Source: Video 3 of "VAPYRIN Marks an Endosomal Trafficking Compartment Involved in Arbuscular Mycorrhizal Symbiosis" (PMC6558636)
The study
VAPYRIN is a plant protein needed for arbuscular mycorrhizal symbiosis. Tagged with GFP, it labels small subcellular structures of unknown identity, called Vapyrin-bodies. The authors co-express it with fluorescent markers of known compartments to find out what these bodies are.

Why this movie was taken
It is one of a series pairing VAPYRIN with different markers. Nicotiana benthamiana leaves were infiltrated with Agrobacterium for transient expression of VAPYRIN-GFP (green) and the endosomal marker mCherry-RabD2b (red); overlapping signal appears yellow. Single merged panel from a confocal microscope, with the two channels acquired sequentially to avoid bleed-through, 2 to 5 days after infiltration. There are 36 frames; the printed clock runs from 00:00 to 01:30, read as minutes:seconds, so about 2.6 s per frame. The white scale bar is unlabelled; the paper's corresponding still figures use 10 µm. The lower part of the last frame is blank.

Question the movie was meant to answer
How are the VAPYRIN and RabD2b signals positioned relative to each other, and how does each behave over time?

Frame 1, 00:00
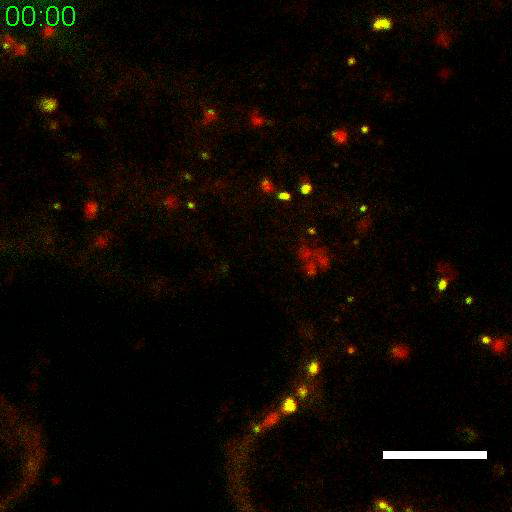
These are leaf cells of *Nicotiana benthamiana*, probably epidermal, where a large vacuole presses the cytoplasm into a thin layer and strands. In such cells, myosins normally carry Golgi stacks and endosomes along actin. RabD2b is a small Rab GTPase whose membrane-bound form marks the Golgi and *trans*-Golgi network in other work (PMC3040128), and it serves here as an endosomal marker. VAPYRIN combines a VAP-like MSP domain with ankyrin repeats, suggesting a role in membrane trafficking, and root cells need it to accommodate mycorrhizal fungi. No fungus is present here, so the experiment asks which membranes overexpressed VAPYRIN joins by itself, and whether its bodies travel with RabD2b compartments.

At the start, the overlap is one-sided. Several compact, bright bodies carry both signals strongly, including a row in a narrow cytoplasmic strip beside signal-poor, probably vacuolar, space. Even the small VAPYRIN bodies carry clear, if weaker, RabD2b signal. The reverse does not hold: other RabD2b compartments, generally broader, show little VAPYRIN, notably a cluster of several, and some have a VAPYRIN body only at their edge. Faint diffuse signal in the cytoplasm suggests unbound pools of both proteins.

Side-by-side pairs could be docked organelles, subdomains of one compartment, or chance neighbours; because the channels were acquired sequentially, fast movement could also offset them. Sustained joint movement would favour a physical association.

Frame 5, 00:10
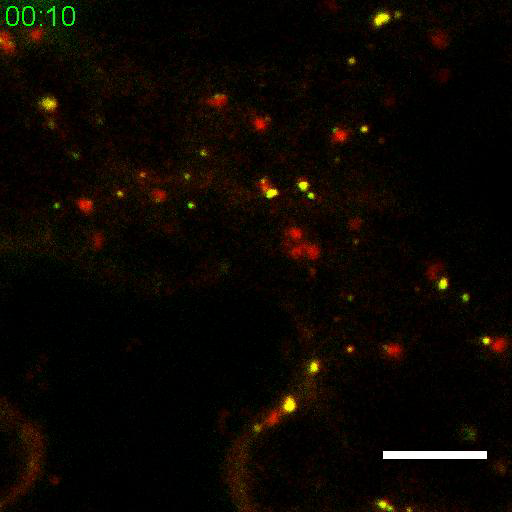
Intracellular transport is selective here. Neighbouring compartments behave differently, so bulk streaming alone is an unlikely explanation; intermittent myosin-driven transport along actin probably contributes. Several VAPYRIN bodies hardly move, while one small body appears to jump about 3 µm toward a larger double-labelled body in the first 2–3 s, then creeps up beside it. If the bar is 10 µm, that slows from about 1.2 to 0.2–0.3 µm/s. A small double-labelled body leaves the RabD2b cluster; others appear farther along, but gaps between frames make their identities uncertain.

Partnership also varies. One RabD2b compartment shifts over a micrometre with its VAPYRIN patch still at its edge, which favours attachment or a shared membrane over chance. A bright double-labelled body closes on another RabD2b compartment and stays against it for about 8 s, resembling docking, although no fusion is resolved. Elsewhere, RabD2b compartments shift while nearby VAPYRIN bodies stay put, so proximity alone does not mean tethering. The RabD2b cluster loosens into distinct units, suggesting that it was a group of separate organelles.

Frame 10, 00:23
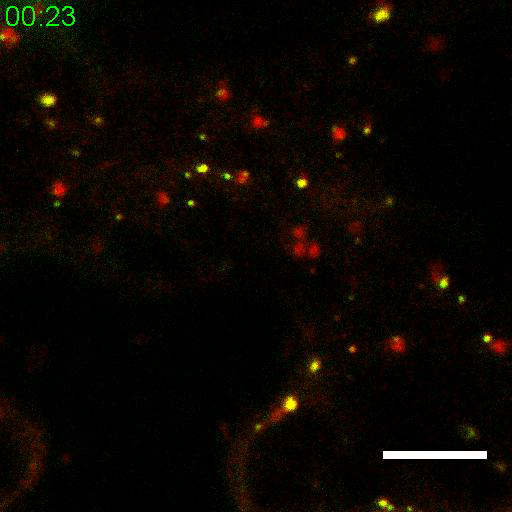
Docking proves reversible. The bright double-labelled body stays against its RabD2b compartment until about 00:18, then pulls away, passing about 4 µm along the cytoplasm in the last 2–3 s (roughly 1.6 µm/s if the bar is 10 µm). The RabD2b compartment follows only slightly, so this contact was a temporary association rather than fusion. The small VAPYRIN body that had crept up to another double-labelled body also leaves. It appears to run to the docked pair at up to 1.6 µm/s, pauses beside it, and ends between the separated partners. Such stop-and-go runs fit myosin-driven movement on actin, with pauses at organelle contacts.

Other pairs differ: a RabD2b compartment shifts about a micrometre with its VAPYRIN patch still attached, and two pairs on the far side stay together almost motionless. In contrast, one RabD2b compartment drifts about 3 µm and comes to lie beside a stationary VAPYRIN body, showing how chance neighbours arise. The RabD2b cluster remains as three distinct, VAPYRIN-poor units.

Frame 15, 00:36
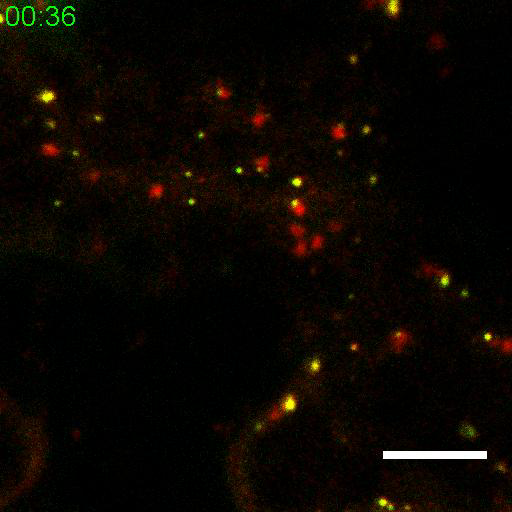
The clearest evidence yet for physical coupling is a RabD2b compartment that appears to travel about 12 µm over the last 8 s at up to 2.2 µm/s (if the bar is 10 µm), slowing beside the RabD2b cluster. Its VAPYRIN patch is visible at its edge during the fast run and after it slows, so the offset is not simply a product of sequential acquisition. The two proteins probably mark a tethered pair or distinct domains of one organelle.

The bright double-labelled body that undocked earlier keeps running the same way across the cell, covering roughly 18 µm in 8 s (1.7–2.8 µm/s). By 00:30 it brushes a stationary double-labelled body and by 00:33 it is past it, probably leaving the view. The stationary body neither moves nor gains signal, so nothing was dragged or fused, which fits individual myosin-driven transport on actin rather than bulk flow.

Contact alone does not couple organelles. The runner's former RabD2b partner is touched by the small VAPYRIN body for several seconds, then moves off, keeping its own patch and leaving that body behind. The compartment that drifted beside a stationary VAPYRIN body also departs alone, supporting chance proximity there.

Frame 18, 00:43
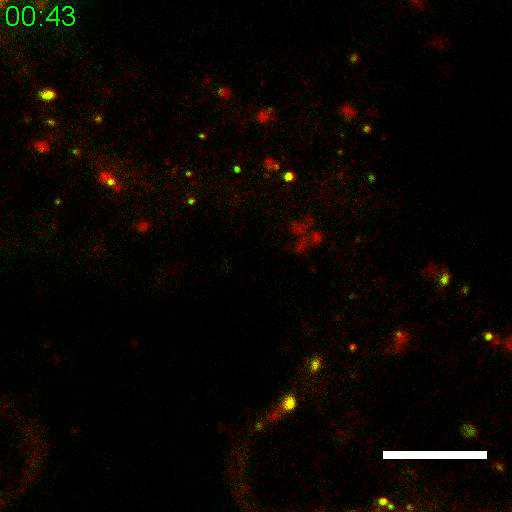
The coupled RabD2b compartment sets off again with its VAPYRIN patch, strengthening the case for a physical link that survives transport. It leaves the cluster and appears to cover about 19 µm in 7–8 s (1.8–2.9 µm/s if the bar is 10 µm), consistent with myosin-driven transport. It passes between two small VAPYRIN bodies that stay put, arguing against bulk flow. Its patch sits toward the leading side during the run, then lies between two RabD2b lobes. The compartment may have turned or stretched, or come up beside a faint compartment already there; fusion is not resolved. A slower RabD2b compartment also shows its patch moving from one side to the other, so the VAPYRIN domain's orientation probably is not fixed.

RabD2b compartments also move without obvious VAPYRIN: one travels about 3.5 µm, and a fourth closes on the VAPYRIN-poor cluster, which tightens into touching but distinct units. VAPYRIN is therefore not a general requirement for their movement. The bodies beside the vacuole remain still, showing that mobility is local.

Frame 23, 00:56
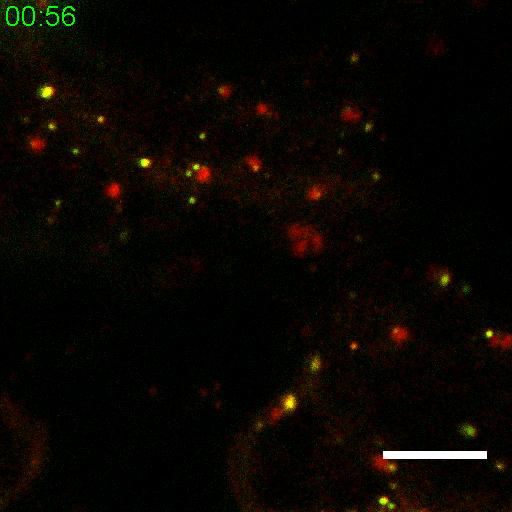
Long runs share one cytoplasmic corridor, and a VAPYRIN-RabD2b link that survived transport appears to be lost. A second bright double-labelled body, stationary until recently, creeps up to the RabD2b compartment that released the first one earlier. It rests against it at about 00:46–00:49, then runs about 11 µm in 5 s (just over 2 µm/s if the bar is 10 µm) and slows. That compartment again stays behind with its own VAPYRIN patch, so one RabD2b compartment can make successive, short contacts with different VAPYRIN bodies. Two RabD2b compartments then appear to travel the same way one after the other, the first covering about 16 µm in 7–8 s, which suggests shared actin tracks. A small VAPYRIN body starts along this route only after the bright body passes, while three nearby ones hold still, so motor engagement seems individual.

The coupled RabD2b compartment parks, its patch shifts outward by 00:51, and by 00:54 the patch is gone, through detachment or loss of focus. The coupling therefore survives transport but may be reversible. The passing bright body does not brighten as the patch disappears, so it probably did not collect it. The compartment's second lobe moved off, so it was probably a neighbour, not a fusion product.

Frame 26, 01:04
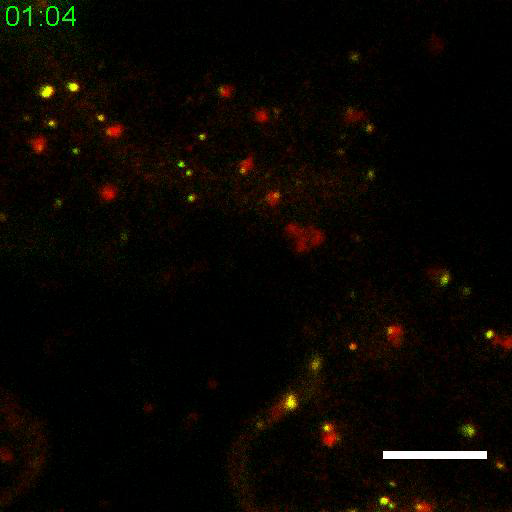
The shared corridor is now working as a stop-and-go track. The bright double-labelled body speeds up again, covering about 10 µm by 01:01 at 1.8–2 µm/s (if the bar is 10 µm), then halts about 2.5 µm from another double-labelled body. It touches a small double-labelled body on the way without carrying it off. A RabD2b compartment follows at about 2.4 µm/s, then slows to below 1 µm/s. It leaves behind two small VAPYRIN bodies it had been touching; one shifts past the other, again showing that contact need not couple. Individually regulated myosin engagement on common actin tracks probably explains this.

Elsewhere, VAPYRIN remains attached but mobile at the surface of RabD2b compartments. One creeps about 5 µm near the vacuolar bodies with VAPYRIN shifting from its trailing side to its flank, though it could have picked up a second body. The parked compartment that lost its patch remains without one, which modestly favours detachment.

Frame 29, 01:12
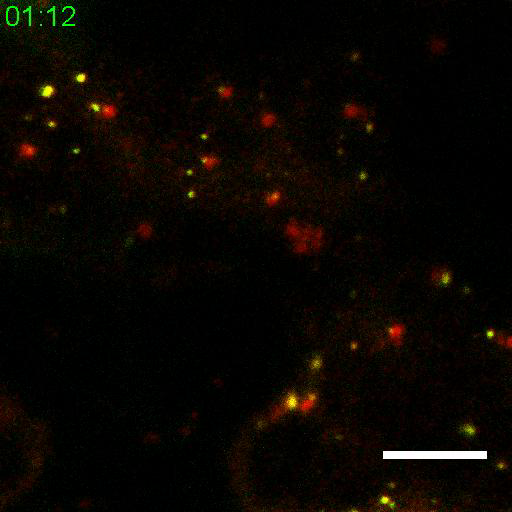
Transport of VAPYRIN-marked RabD2b compartments continues in short bursts, and contact and coupling remain separable. Near the vacuolar bodies, one RabD2b compartment barely moves until 01:09, then shifts about 3 µm (roughly 1.2 µm/s if the bar is 10 µm) and stops beside a stationary double-labelled body, its VAPYRIN patch still attached. Another moves about 3.5 µm by 01:09 with its patch leading, then halts among small VAPYRIN bodies that hardly move. This favours tethering or distinct domains of one organelle over chance overlap.

A RabD2b compartment lacking a clear patch, probably the one that lost it, leaves its parking place and passes a dim VAPYRIN body without carrying it off. VAPYRIN is thus not visibly needed for departure.

A small VAPYRIN body leaves its neighbour at about 1.2 µm/s, possibly by myosin. By 01:12 it has either joined the small double-labelled body beside a RabD2b compartment or left focus. The bright body drifts away from its stationary neighbour without docking.

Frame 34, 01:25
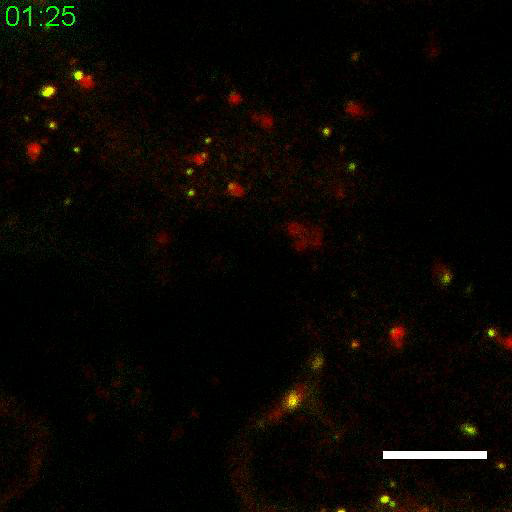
A RabD2b compartment appears to change VAPYRIN partners, more evidence that these contacts are reversible. By 01:14 its small double-labelled neighbour is gone, and a similar body appears about 6 µm away, probably the same one after a run above 2 µm/s if the bar is 10 µm. The compartment then moves about 2.5 µm by 01:17, against a bright double-labelled body, and stays there for about 8 s without resolvable fusion. Another small VAPYRIN body leaves the neighbourhood of a RabD2b compartment after 01:22 at roughly 1.5 µm/s, consistent with its own myosin drive.

VAPYRIN patches remain movable at compartment surfaces. One compartment creeps 3–4 µm as its patch shifts to the leading side. Another slides about 1 µm while its patch hardly moves, ending on the opposite side, so the patch may be separately anchored, or the compartment may have rolled. Three neighbouring VAPYRIN bodies barely move.

Near the vacuole, the RabD2b compartment beside the bright double-labelled body lies along that body's flank by 01:14, and its own VAPYRIN patch is no longer resolved. Its signal weakens by 01:17 but some remains there through 01:25, so it may have stayed docked, or partly left the focal plane.

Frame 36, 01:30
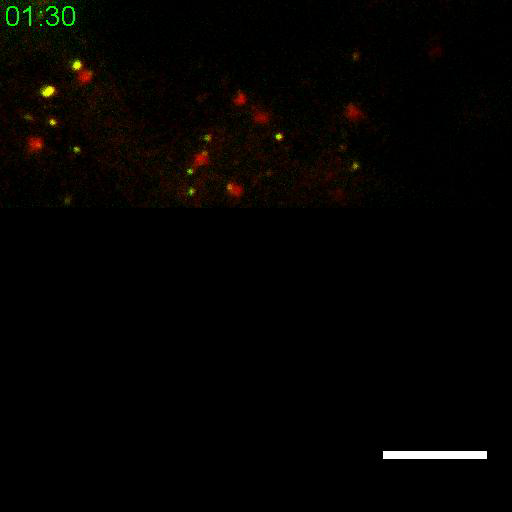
Transport stays local and selective to the end. A small VAPYRIN body that also carries RabD2b creeps about 1 µm by 01:27, then runs 3–4 µm by 01:30 (roughly 1.4 µm/s if the bar is 10 µm), and is last seen a short distance from two RabD2b compartments that are drawing closer. Three other VAPYRIN bodies barely move, which again fits individual myosin engagement. A bright double-labelled body, probably the recent docking partner, shifts about 1 µm while its RabD2b neighbour follows less, so their contact loosens slightly without clear undocking. Another RabD2b compartment keeps its VAPYRIN patch at its edge.

The vacuolar bodies and RabD2b cluster hardly move through 01:27; the last scan is incomplete, so their later state is unknown.

Overall, the overlap is one-sided: the clear VAPYRIN-bodies carry RabD2b signal, while some RabD2b compartments show little VAPYRIN or carry it only as an edge patch. The two often touch, sometimes travel together and can part. VAPYRIN therefore probably occupies a subset or domain of the RabD2b system, or separate RabD2b-bearing organelles that dock with the broader compartments; this resolution cannot decide, nor show whether VAPYRIN itself tethers them.

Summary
In these leaf cells, transport on what are probably shared actin tracks carries VAPYRIN-bodies and RabD2b compartments in individual stop-and-go runs. From 00:00, the two proteins share compact bodies, while broader RabD2b compartments contain little VAPYRIN or carry it as an edge patch. Contacts form and break: a bright double-labelled body stayed against a RabD2b compartment until about 00:18, then left, and a second one rested against the same compartment at about 00:46–00:49 before running off. Some partners travelled together at up to 2–3 µm/s (if the bar is 10 µm) between about 00:28 and 00:43, with the patch changing sides. That link was probably lost by 00:54, although loss of focus is possible. From 00:49 to 01:04, several organelles used one corridor in succession while neighbouring bodies stayed put, which argues against bulk streaming. A RabD2b compartment docked against another double-labelled body at about 01:17, and the pair was still close at 01:30. No fusion was resolved. The VAPYRIN-poor RabD2b cluster rearranged but persisted through 01:27.

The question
Partly answered. The overlap is incomplete and one-sided. The clear VAPYRIN-bodies, including the small ones, carry RabD2b signal at about half or more of their VAPYRIN signal as displayed; in the companion movie with the Golgi marker MEMB12, most VAPYRIN-bodies show much less marker, so bleed-through is an unlikely explanation unless settings differed. In contrast, some RabD2b compartments have little VAPYRIN or only an edge patch. Both populations alternate between rest and rapid runs. Some pairs move together (about 00:28–00:43; 01:04–01:12), supporting physical association, while others separate (00:18–00:23; 00:49–00:56), so coupling is neither universal nor always permanent. RabD2b compartments without obvious VAPYRIN also move. The movie does not distinguish VAPYRIN on a RabD2b subdomain from separate docked organelles, and fast movers may be displaced between sequential channels. Without drug treatments or controls for overexpression, it cannot identify the motor or show tethering by VAPYRIN. In mycorrhizal *Medicago* roots, VAPYRIN under its own promoter formed puncta that matched none of the Golgi, trans-Golgi or endosome markers tested (PMC9445082), so the overlap here may depend on the expression system.

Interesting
1. Patches change sides and compact bodies leave broader RabD2b compartments (00:18–00:23; 00:49–00:54). In other plant work, trans-Golgi network compartments attach to Golgi stacks, detach and reattach (PMC9096111), and RabD2b marks both organelles (PMC3040128); VAPYRIN might mark such a compartment. The separation is well supported, but the identity is a guess. Test with three-colour imaging using Golgi and trans-Golgi network markers, acquired simultaneously.

2. Two small VAPYRIN bodies beside the busy corridor shift only about 0.6 and 1.3 µm in 90 s, even as compartments touch or pass them. They may be anchored. The MSP domain alone would not insert them in the ER, since plant VAP27 proteins sit there through a C-terminal transmembrane domain (PMC11255254), so any ER anchor would probably need a partner protein or lipid. I am confident about the low mobility, not the anchor. Test with an ER marker, MSP-domain mutants, and actin or myosin inhibition.

3. The RabD2b cluster stays VAPYRIN-poor while loosening and tightening (00:00–01:27). It could be a distinct membrane class, perhaps Golgi stacks, or an overexpression effect. Its persistence is clear, its cause unknown. Test with Golgi markers, lower expression, and RabD2b expressed without VAPYRIN.

